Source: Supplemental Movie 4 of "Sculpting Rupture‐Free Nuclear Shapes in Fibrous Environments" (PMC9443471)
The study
The authors build suspended networks of polystyrene fibres with controlled diameter and spacing, coat them with fibronectin to mimic fibrous extracellular matrix, and study cell shape, cell forces and the nucleus in cells that attach to them.

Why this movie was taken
It is one of a set comparing fibre diameters (200, 350 and 800 nm); this one is the 800 nm case. A droplet of suspended C2C12 mouse myoblasts is added to the network and imaging starts at once. No drug treatment is mentioned and there is no fluorescent marker: this is transmitted-light time-lapse with a 20x objective. Single panel. The horizontal lines are the 800 nm fibres, about 10-12 µm apart by design; the vertical lines at left and right, labelled 2000 nm, are support fibres about 250 µm apart, fused to the thin fibres where they cross. The printed clock (h:min) runs from 00:00 to 01:00; the stated frame interval is 1-3 min. Scale bar 50 µm.

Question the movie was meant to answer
On fibres of this diameter, what happens to the area and outline of each cell, and to the fibres it touches, during the first hour?

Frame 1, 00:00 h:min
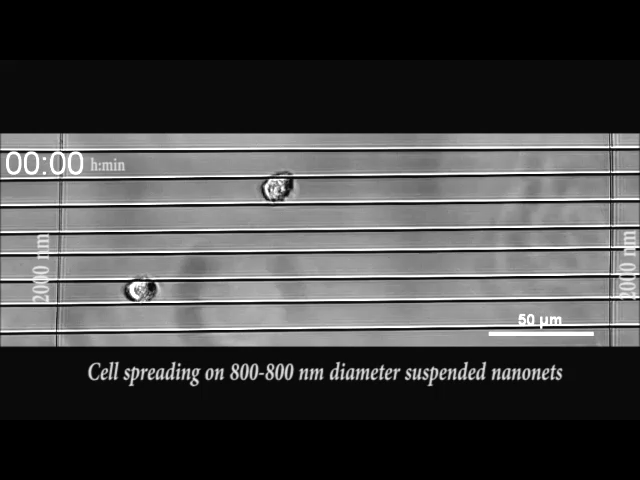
Two C2C12 myoblasts have just landed on the fibronectin-coated network and are still in their suspended state: each is rounded, about 15 µm across, and refracts light strongly because it is thick. In suspension, cortical actomyosin tension keeps such a cell near-spherical, with spare membrane stored in folds and blebs, and the rough outlines here probably reflect that.

Each cell sits in the gap between two neighbouring fibres, overlapping the upper one and reaching about to the lower, so adhesive ligand is available only along narrow lines with open medium between them. From other work, integrins binding fibronectin cluster into adhesions, and their signalling through Rac and Arp2/3 drives actin polymerization that pushes the membrane outward. Myosin II then pulls on those adhesions. Here the cell must extend along fibres and bridge gaps, and a suspended fibre bends if the sideways pull is large enough, so it also acts as a force gauge. An 800 nm fibre resists bending far more than a 200 nm one.

The experiment asks how cell area, outline and fibre shape change together. At this point neither cell shows a clear protrusion along a fibre, and the fibres beside them run straight, so there is no visible sign of spreading or of contractile load. Contact looks likely, but firm integrin adhesion cannot be judged from this frame.

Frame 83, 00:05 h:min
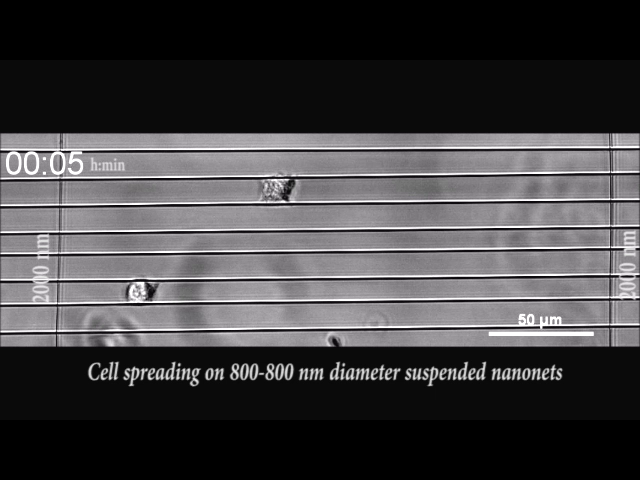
Both myoblasts have begun to trade cortex-dominated rounding for fibre-guided adhesion, the upper one faster. Its outline has become boxy between its two fibres, with corners drawn out along them, and its bright refractile body has turned grainy and dimmer, as expected if it is thinning. Its length has barely increased, so this is mainly a change of shape, not yet a large gain in area.

The lower cell stays round and refractile, but by 4-5 min it has a small pointed extension on the side away from the nearby support fibre, along the upper of its two fibres. Probably integrins engaged on that fibronectin line locally favour actin polymerization, while cortical tension still rounds the rest. The difference in pace may reflect earlier or firmer contact by the upper cell.

The fibres remain straight, so any contractile pull is too small to bend 800 nm fibres visibly; it does not show that pulling is absent.

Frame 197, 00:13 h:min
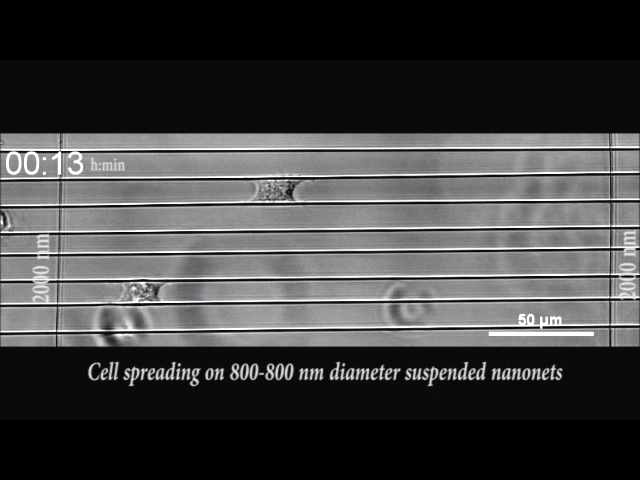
Both myoblasts are now spreading by the same route, with the lower one a few minutes behind, which supports a difference in timing rather than in kind. Between about 6 and 9 min the lower cell loses its bright, round form and gains footholds on both of its fibres. By 13 min its corners reach along them in both directions, though its grainy centre still looks thick. The upper cell's corners have lengthened into thin points, bringing it to roughly 30 µm tip to tip.

The free edges between fibres now curve inward, most clearly on the upper cell. From other work, such arcs form when actomyosin surface tension draws an unsupported edge inward against line tension between its anchors [PMC8391736]. Thinning and unfolding of stored membrane probably supply the added area.

The upper cell has also begun to pull: since about 8-10 min each of its fibres has bowed inward by about 0.3 µm, so their gap narrows by roughly 0.5-0.6 µm. That is barely visible, but the same two fibres were straight at 00:00 and the next empty gap is unchanged, so fibre layout cannot explain it. Contractile load and concave edges therefore appear together while the corners still advance. The lower pair has not narrowed, which fits that cell's later footholds.

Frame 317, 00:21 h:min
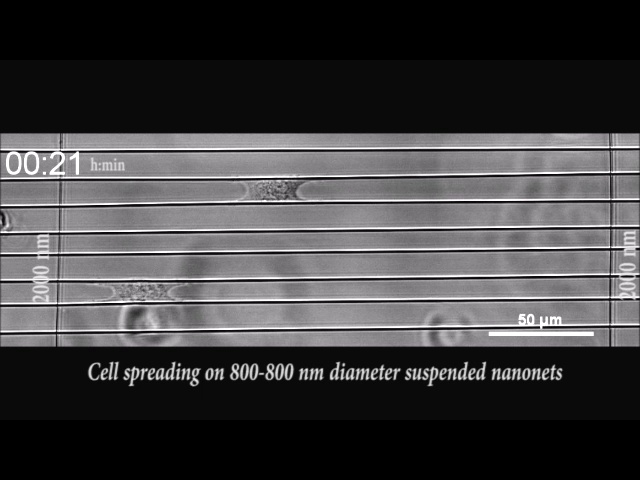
Both myoblasts have moved from gaining footholds to spreading along their fibre pairs, and the lower cell, though it started later, has overtaken the upper one. It lengthens from about 25-30 to 45-48 µm tip to tip, against roughly 32 to 40 µm for the upper cell. Its last bright, refractile spots fade by about 18 min, leaving a flatter, evenly grainy body, so stored height and membrane are probably being converted into spread area. Late contact therefore did not limit its later rate.

The corners advance in both directions as thin strips on the fibres, probably by actin polymerization behind new integrin adhesions. The concave free edges follow them outward, widening each cell body to about 25 µm while remaining smooth arcs. That fits edge tension balanced between moving anchors, and shows net spreading despite it.

Neither cell has extended beyond its original two fibres, but both now draw those fibres together. The lower pair, unbent at 13 min, narrows by about 0.6-0.7 µm, mostly after 15 min, once that cell is anchored on both fibres. The upper pair's narrowing grows to about 1 µm. Inward pull thus rises in each cell during its rapid spreading, even though 800 nm fibres move very little.

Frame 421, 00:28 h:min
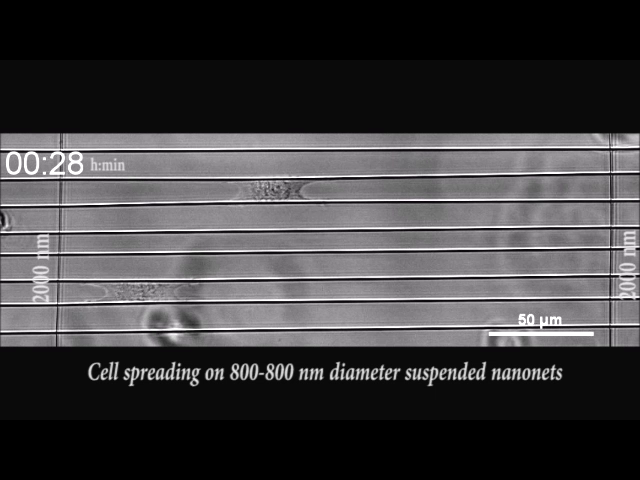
Both myoblasts keep spreading along their original fibre pairs, but the lower cell's elongation seems to be slowing: it gains roughly 10 µm, to about 55 µm tip to tip, after gaining about 20 µm over the previous interval. The upper cell adds about 5 µm, with its clearest new tip on the lower fibre. Stored membrane is probably running down and tension rising, so each further advance of actin costs more, though faint tips make these rates approximate.

The concave edges still move outward, widening the lower body from about 25 to just over 30 µm. Its granular interior becomes fainter and more dispersed, consistent with continued flattening, while the upper cell keeps a denser centre. A rounded, out-of-focus cell drifts past beneath the lower one without spreading, as expected without adhesion to a fibre.

The two cells differ in pull. The upper pair's gap narrows further, from about 1 to 1.4-1.5 µm less than at the start, so that cell's contractile load is still building as it spreads. The lower pair's narrowing holds near 0.65 µm, so that cell's slower elongation is not accompanied by a rise in inward pull.

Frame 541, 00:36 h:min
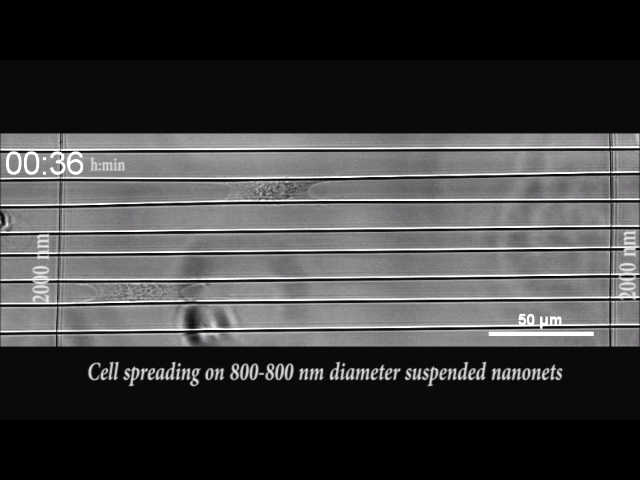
Both myoblasts keep spreading outward along their fibre pairs, and the upper cell is now keeping pace. The free edges advance steadily, widening the lower cell body from about 31-33 to 39-40 µm and the upper from roughly 28 to 36 µm. The lower cell's edge nearest the support fibre does most of the work, moving about 4-5 µm against about 3 µm at its other end, so adhesion and actin assembly are probably more productive on that side. Because this edge advance is no slower than before, the earlier idea of stored membrane running down loses support.

The upper cell's dense centre becomes more dispersed, consistent with flattening. The concave arcs persist, as expected if edge tension still opposes growth at the anchored corners.

The upper pair's gap is now about 1.8 µm narrower at the cell than at the start, against about 1.4-1.5 µm at 28 min, each fibre bowing inward by nearly 1 µm. The gap beside this pair widens to match, while an empty gap farther away is unchanged, so the cell is drawing its two fibres together. The lower pair changes little. One cell can therefore widen while its pull grows and the other while its pull stays nearly level.

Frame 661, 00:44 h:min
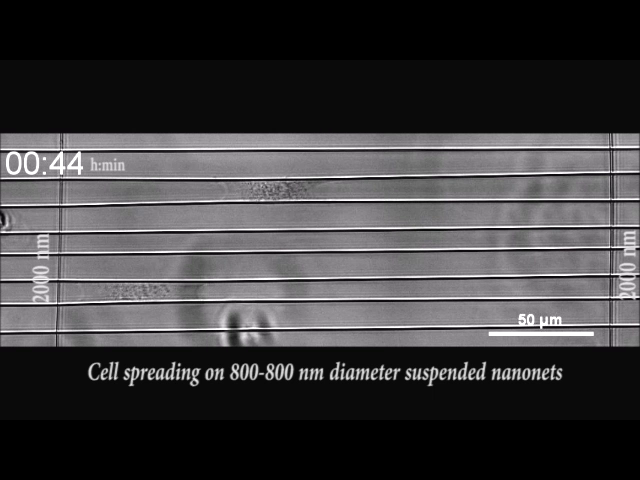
Both myoblasts are still gaining area between their original two fibres, now mainly by extending thin, organelle-poor lamella. The lower cell's granular interior stays about 30 µm long while its free edges move outward, widening the body from about 40 to 52-54 µm, its fastest widening since the edges became clear. Actin-driven edge advance is therefore probably outrunning the spread of organelles. Fainter edges fit a thinner cell margin, although a slight focus change could contribute.

The two edges now advance about equally, roughly 7 µm toward the support fibre and 6-7 µm the other way, though an out-of-focus shadow blurs the second. This weakens the earlier idea that adhesion and actin assembly are lastingly better on the support side. The upper cell gains less, about 2-4 µm at each end, and its interior remains densely granular.

Pull and spreading rise together in the lower cell: after about 20 min with little change, its fibre gap narrows by a further 0.6 µm, to about 1.3 µm less than at the start. The upper pair, which bowed earlier, moves by only about 0.1 µm, so its load is levelling off while that cell still widens slowly.

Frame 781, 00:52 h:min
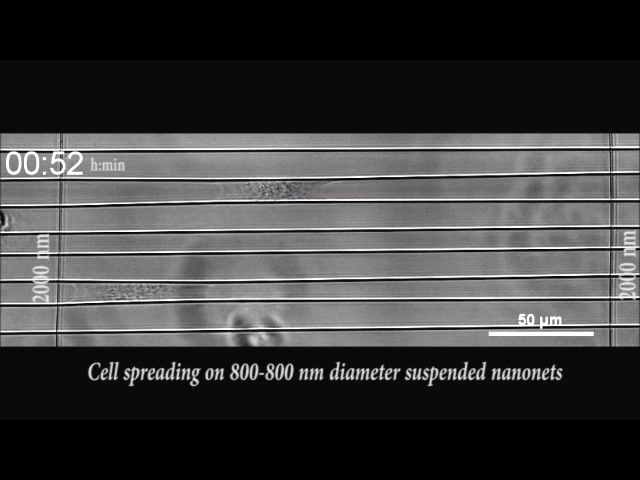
Both myoblasts are still spreading between their original fibre pairs, but the lower one is slowing, adding about 8 µm to its body after 13-14 µm in the previous interval. Its free edge away from the support fibre moves 4-5 µm, and the opposite edge about 3 µm toward the support fibre. Its granular interior lengthens only slightly, staying near 33 µm in a body of about 60 µm, so organelles still lag well behind the thin lamella. The upper cell gains about 3 µm at each end, much as before, and keeps its dense, granular centre. Its concave edges persist, with a thin corner extended along the upper fibre.

The lower pair draws together by another 0.7 µm, to about 2 µm less than at the start, now matching the upper pair, which adds only about 0.2 µm. Rising pull could oppose edge advance, but it rose almost as much during the faster previous interval, so it does not by itself explain the slowdown. Some of the extra bow may also arise because the cell now reaches closer to mid-span, where the same force bends a fibre more.

A third, out-of-focus cell stops drifting at the lowest visible fibre but stays rounded; firm attachment cannot be judged.

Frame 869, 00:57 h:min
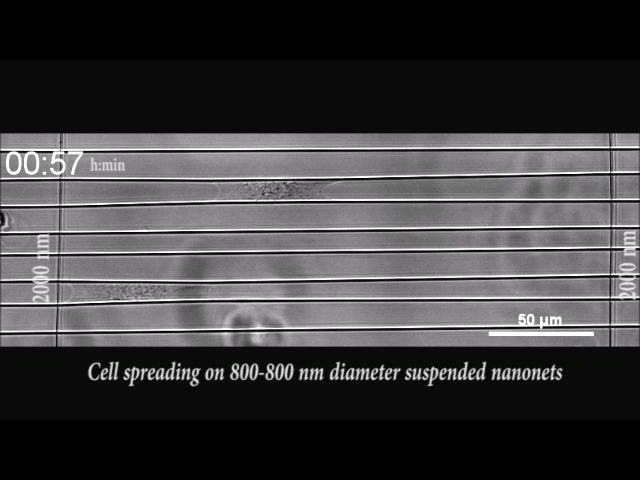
Both myoblasts are still spreading between their original fibre pairs, a little more slowly than before. The lower cell's free edge advances about 2 µm toward the support fibre, mostly after 55 min, and the opposite edge gains about 2 µm, though the out-of-focus shadow makes that estimate weak. Its body now spans about 65 µm, and its granules scatter only slightly farther into the thin lamella. The upper cell advances about 1 µm at one end and perhaps 2 µm at the other, keeping its denser centre.

The concave arcs look crisper at both cells. A small focus shift probably explains this, but they confirm continuous lamella bridging the gap, curved inward between leading corners. Edge tension and net actin assembly may be moving toward balance, although five minutes is too short to call a plateau.

Both fibre pairs hold their waists, each gap about 2 µm narrower at the cell than at the start. The lower pair closes by at most another 0.1-0.2 µm, close to the effect of the focus shift. The cells therefore keep an inward pull on the 800 nm fibres while its growth has nearly stopped. The third cell changes outline but remains rounded.

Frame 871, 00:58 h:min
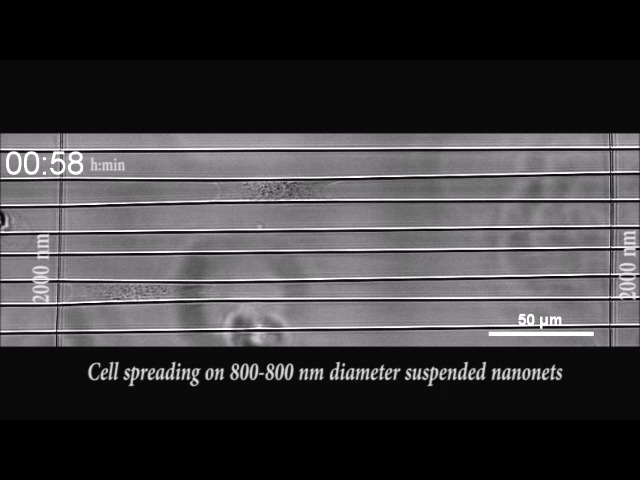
Neither myoblast changes measurably in this single minute. That fits the small steps of the previous few minutes: at about 0.3-0.5 µm per minute, advance of the lamella would be too small to separate from uncertainty in these faint edges. The upper cell's concave edge holds its position between the same two anchored corners, and its granular centre stays compact. The lower cell's granules keep essentially the same spread, so no clear redistribution of organelles accompanies the pause.

The lower cell's arcs, crisp a minute ago, are faint again while its body stays in place. This supports a focus change rather than retraction or sudden thinning. One minute cannot show whether net actin assembly and edge tension have reached balance.

The gaps between the loaded fibres are unchanged, so there is still no detectable added inward pull on the 800 nm fibres. The third cell remains rounded.

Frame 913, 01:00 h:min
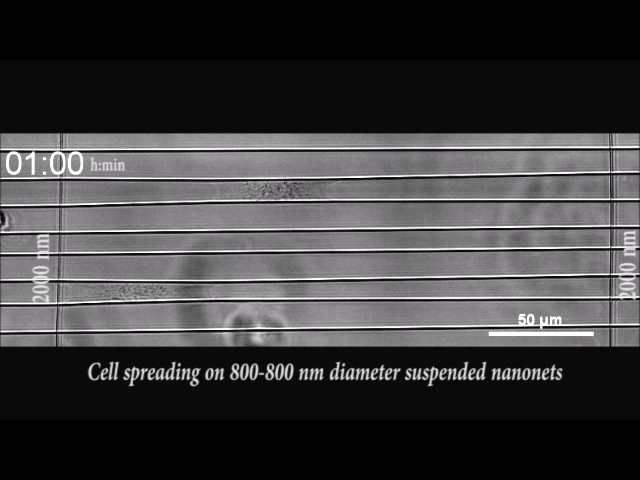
Both myoblasts end the hour as thin sheets still stretched between their original fibre pairs, and neither gains measurable area in these two minutes. The upper cell keeps its body of about 50 µm, with dense central granules and arcs strung between anchored corners. The lower cell's arc holds just short of the support fibre. A faint line in the out-of-focus shadow, if it is the opposite edge, puts that body nearer 65-70 µm; it probably reveals an existing margin rather than sudden growth. Actin assembly and edge tension may be close to balance, but slow spreading could continue undetected.

Both fibre pairs keep their waists without further change: each gap is about 2 µm narrower at the cell than when the cells landed, while an empty gap between the two pairs has kept its width all hour. Because both pairs were straight at 00:00, the waists come from the cells' inward pull and not from fibre layout. The pull is therefore sustained while spreading is at or near its limit of detection, as expected if actomyosin tension is carried by the adhesions along the two fibres. The third cell remains rounded.

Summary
C2C12 myoblasts convert a rounded, cortex-dominated body into a thin sheet strung between two fibronectin-coated fibres, and draw those fibres together as they do so. In the usual model, integrins anchor the cell along each fibre, actin polymerization advances membrane, and actomyosin tension curves the unsupported edges inward; none of these molecules is visible here.

Both cells are round, about 15 µm across, at 00:00. The upper cell develops corners by 00:05; the lower gains footholds at about 00:06-00:09. By 00:21 both have flattened between concave edges, and the lower cell has overtaken the upper. The bodies then widen through 00:36 to about 50 µm and 65-70 µm by 01:00. The lower cell widens fastest between 00:36 and 00:44, and gains are smaller near the end.

Both fibre pairs start straight. The upper pair begins to bow inward at about 00:08-00:10 and its gap is 1 µm narrower by 00:21, 1.8 µm by 00:36 and about 2 µm from 00:52. The lower pair bows in two steps, about 0.65 µm between 00:15 and 00:21 and then from about 0.7 to 2 µm between 00:36 and 00:52, before holding. Contractile load therefore builds during spreading, on its own schedule in each cell.

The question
Each cell's projected area rises roughly three- to three-and-a-half-fold, by rough estimate from about 180 µm² to 550-650 µm². Its outline changes from round (00:00) to a two-fibre sheet with extended corners and inward-curved free edges (00:21, 00:36), then to a longer sheet (00:57, 01:00). Each touched fibre bends inward by about 1 µm at both cells, narrowing each gap by about 2 µm; two empty fibres between the pairs do not move.

The movie answers clearly for outline and for the direction and timing of fibre bending, and partly for area: late margins are faint, and there are only two cells. Fibre deflection is not converted to force, because that depends on fibre stiffness and on where each cell pulls along the span. A final plateau is not established. This movie shows only one diameter; in the companion 350 nm movie fibre pairs are visibly drawn together by several µm, as expected for thinner, more flexible fibres.

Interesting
1. The lower cell's granular interior stays about 30-35 µm long while its lamella extends from about 40 to 65-70 µm. Organelle transport may lag behind actin-driven advance, or organelles may be held near the nucleus. Confidence is moderate, because faint margins and focus shifts interfere. Actin and organelle labels, with microtubule disruption, would test it.

2. The later-starting lower cell overtakes the upper by 00:21. Onset of adhesion and later spreading rate may be controlled separately, by contact geometry or by actin assembly, for example. The observation is firm, but generality from two cells is weak. Many cells should be tracked with adhesion and actin reporters, varying fibronectin density.

3. Fibre bowing starts together with the concave edges in the upper cell, and the lower cell's second step of bowing begins during its fastest widening. Contraction therefore accompanies spreading rather than following it. Confidence is good for the sequence and low for the mechanism: in other cells, inward-curved arcs can form even without myosin IIA [PMC8391736]. A myosin reporter with fibre tracking, plus blebbistatin, would show whether the arcs and bending share myosin dependence.

